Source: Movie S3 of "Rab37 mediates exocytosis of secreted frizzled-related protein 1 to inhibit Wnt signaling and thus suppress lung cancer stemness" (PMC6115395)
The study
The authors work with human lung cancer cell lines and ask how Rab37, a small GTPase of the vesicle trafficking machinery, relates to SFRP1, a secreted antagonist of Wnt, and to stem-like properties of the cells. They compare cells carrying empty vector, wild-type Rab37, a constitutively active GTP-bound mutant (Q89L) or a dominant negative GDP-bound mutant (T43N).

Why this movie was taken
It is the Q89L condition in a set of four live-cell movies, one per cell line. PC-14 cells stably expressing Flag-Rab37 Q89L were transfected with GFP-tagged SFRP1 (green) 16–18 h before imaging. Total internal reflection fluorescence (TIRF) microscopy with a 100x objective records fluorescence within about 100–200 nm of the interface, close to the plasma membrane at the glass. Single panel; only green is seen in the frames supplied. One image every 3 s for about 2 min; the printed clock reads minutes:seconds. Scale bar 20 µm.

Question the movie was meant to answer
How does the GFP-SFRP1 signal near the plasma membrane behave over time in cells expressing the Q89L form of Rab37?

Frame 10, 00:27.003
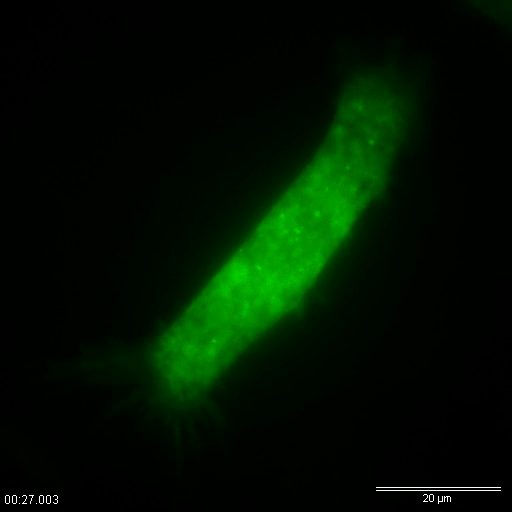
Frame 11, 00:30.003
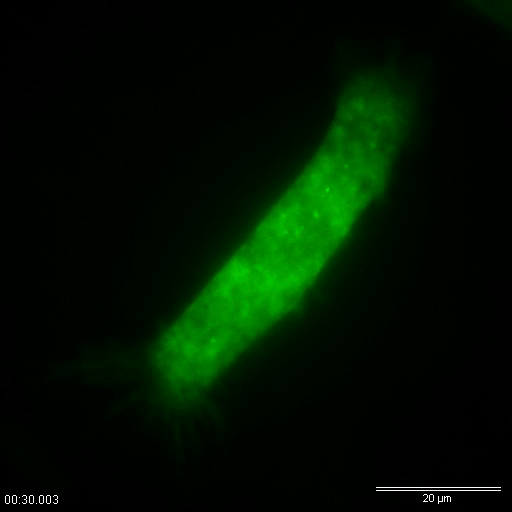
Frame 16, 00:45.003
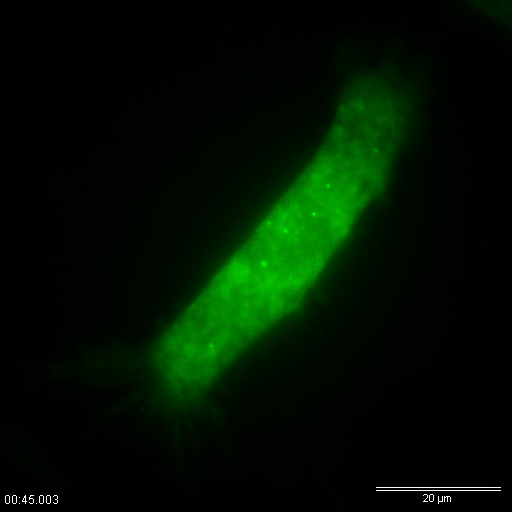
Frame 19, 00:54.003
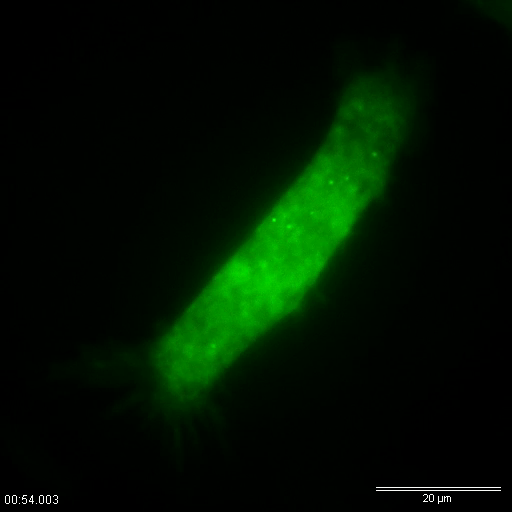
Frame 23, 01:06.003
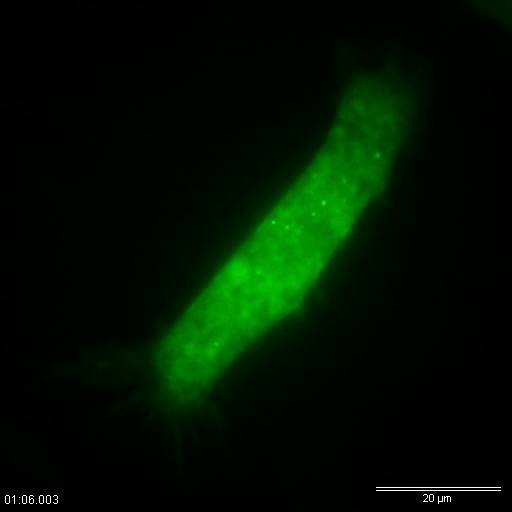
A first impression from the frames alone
One SFRP1 site seems to alternate strong and weak on nearly every other image for almost a minute. Seen in frames: the spot is stronger at 27, 33, 39, 45, 51, 63, 69, 75 and probably 81 s, and weaker or lost at 30, 36, 42, 48, 54, 60, 66, 72, 78 and 84 s. The 57 s image is not on the sheets, and some contrasts (63 versus 66 s, 75 to 81 s) are small. The earlier notes called this irregular flicker and did not point out the alternation. Inference: a vesicle on a flexible tether could rock in depth with a period near 6 s, or faster and aliased by 3 s sampling. But keeping phase for so long is unusual for a biological oscillator, so a frame-locked cause (alternating focus, stage height or video encoding) is a serious rival. The carrier near the process-bearing end does not show the pattern clearly, and the edge carrier is lost at 39 and 51 s when this site is strong, so a uniform focus change does not explain it easily; an alternating tilt could. The spot also shifts by about 1-1.5 µm between roughly 54 and 63 s, so more than one vesicle may be involved. Either answer matters, because it decides whether single-interval dimming in this movie can be read as vesicle behaviour.

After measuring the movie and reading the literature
Blinking SFRP1 spot tracks alternating image sharpness
A glowing spot that seems to fade on every other picture is blurred on those pictures, in step with a faint every-other-image change across the whole cell, so it most likely reflects the microscope rather than a rocking vesicle, although part of the dimming could not be pinned down.

Limits first. No beads, raw files or focus log exist here, and the test that would best tell blur from depth motion came out mixed. Gaussian fits gave equal total light on even and odd frames (ratio 1.01), but they skip three odd frames in which the spot is almost lost. Aperture sums over all 30 frames give 1.31 to 1.40, and 1.17 to 1.34 without those three. I therefore do not claim that light is conserved.

The observation itself is solid. At one GFP-SFRP1 site in one cell, 29 of 29 steps from 15 to 102 s alternate. Of 423 windows searched, only the two overlapping this site do so; the next reaches 21. The image missing from the reader's sheets fits.

On odd frames the spot is wider as well as weaker, in every comparison that could be fitted (2.66 vs 2.11 px). The glow around the cell and the sharpness of its edge alternate in step, each on 38 of 38 testable frames. The spot jumps about 1.3 um without losing phase, which a free oscillator would hardly do. In the wild-type Rab37 movie, a different cell, images go visibly sharp and blurred on 38 of 38 frames; 136 of 165 structures are bright on even frames, 10 on odd. The empty-vector movie alternates in brightness and position instead, and T43N hardly at all. So a clear sharpness alternation is seen in 2 of 4 cells; I claim no more.

An acquisition effect is thus likely (about 85%), alternating focal height most likely (about 65%, inferred). Against it: the S3 cell edge is sharpest when the spot is blurred; the whole-cell change is 1-2%; other puncta have mixed phase, and four change fitted light in a way pure defocus would not give. Block-edge strength also shows a small parity, opposite in the two movies, so encoding is not excluded.

The consequence is modest. Fig. 3e uses frames 15-20, and arrowhead 2, 'vertical movement', points at this site. Its image-to-image dimming should not be read as vertical movement without a focus control. The brightening at 45 s doubles total light, so some real arrival may be present. Blots, pull-downs and long lateral tracks do not depend on this. Supplementary Fig. S3 has no live imaging.

Axial motion that mimics activity is known (PMC7318612); what is left is this case only. Verdict: real observation, probable acquisition artefact; the reader's frame-locked rival is favoured and the tethered vesicle is unlikely (about 6%) but not excluded.

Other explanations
1) Tethered vesicle rocking in depth (6 s or aliased): about 6%, raised after a check. For: aperture light falls 17-40% on odd frames, only this site alternates for 29 steps. Against: wider spot on odd frames, shared phase with the cell halo, phase kept through a 1.3 um jump. 2) Alternating TIRF angle or laser: about 12%. For: aperture light, S1 brightness, puncta light changes. Against: it should not widen the spot; S3 mean changes little. 3) Video encoding: about 7%. For: block-edge strength has parity (8 px blocks: S3 lower on even in 84%, S2 higher in 89%), and fine noise alternates 38 of 38 in S2. Against: opposite sign in the two movies, small (1-2%), no parity in exact block copying, and broad halo 5-40 px out alternates in 87-89% of frames in S3. Not excluded without raw files. 4) Alternating tilt: about 8%; both flanks share sign, puncta phases are mixed. 5) Chance after search: under 1%. Remainder: combinations.

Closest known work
Nearest: PMC7318612 (opened by passages). Same: axial motion makes small structures brighten or dim in single-plane imaging and fakes activity. Differs: mouse two-photon imaging, not TIRF, not locked to alternate frames. PMC5752464 (opened by passages): same group's Rab37/TIMP1 TIRF work with the same horizontal/vertical labels; no alternation in the passages returned. PMC1876815 (opened by search words only): nothing relevant. PMC4550233 and PMC8222795 seen in search lists only. What is left as new: only that this movie set carries the effect and that a figure arrow sits on it; no new biology.

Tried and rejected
Site brightness from whole-cell mean (weak parity, 61% of frames); lateral shift in S3 (none); illumination top/bottom and middle/end ratios (weak); fine texture in S3 (none); exact block copying (no parity) but block-edge strength does have weak parity. Principal components: component 5 alternates (93% of frames), component 4 in the opposite sense (79%), the largest two do not. My earlier claim that total light is constant was tested again with apertures and is withdrawn. The sharpness measure does find the plain S2 case.

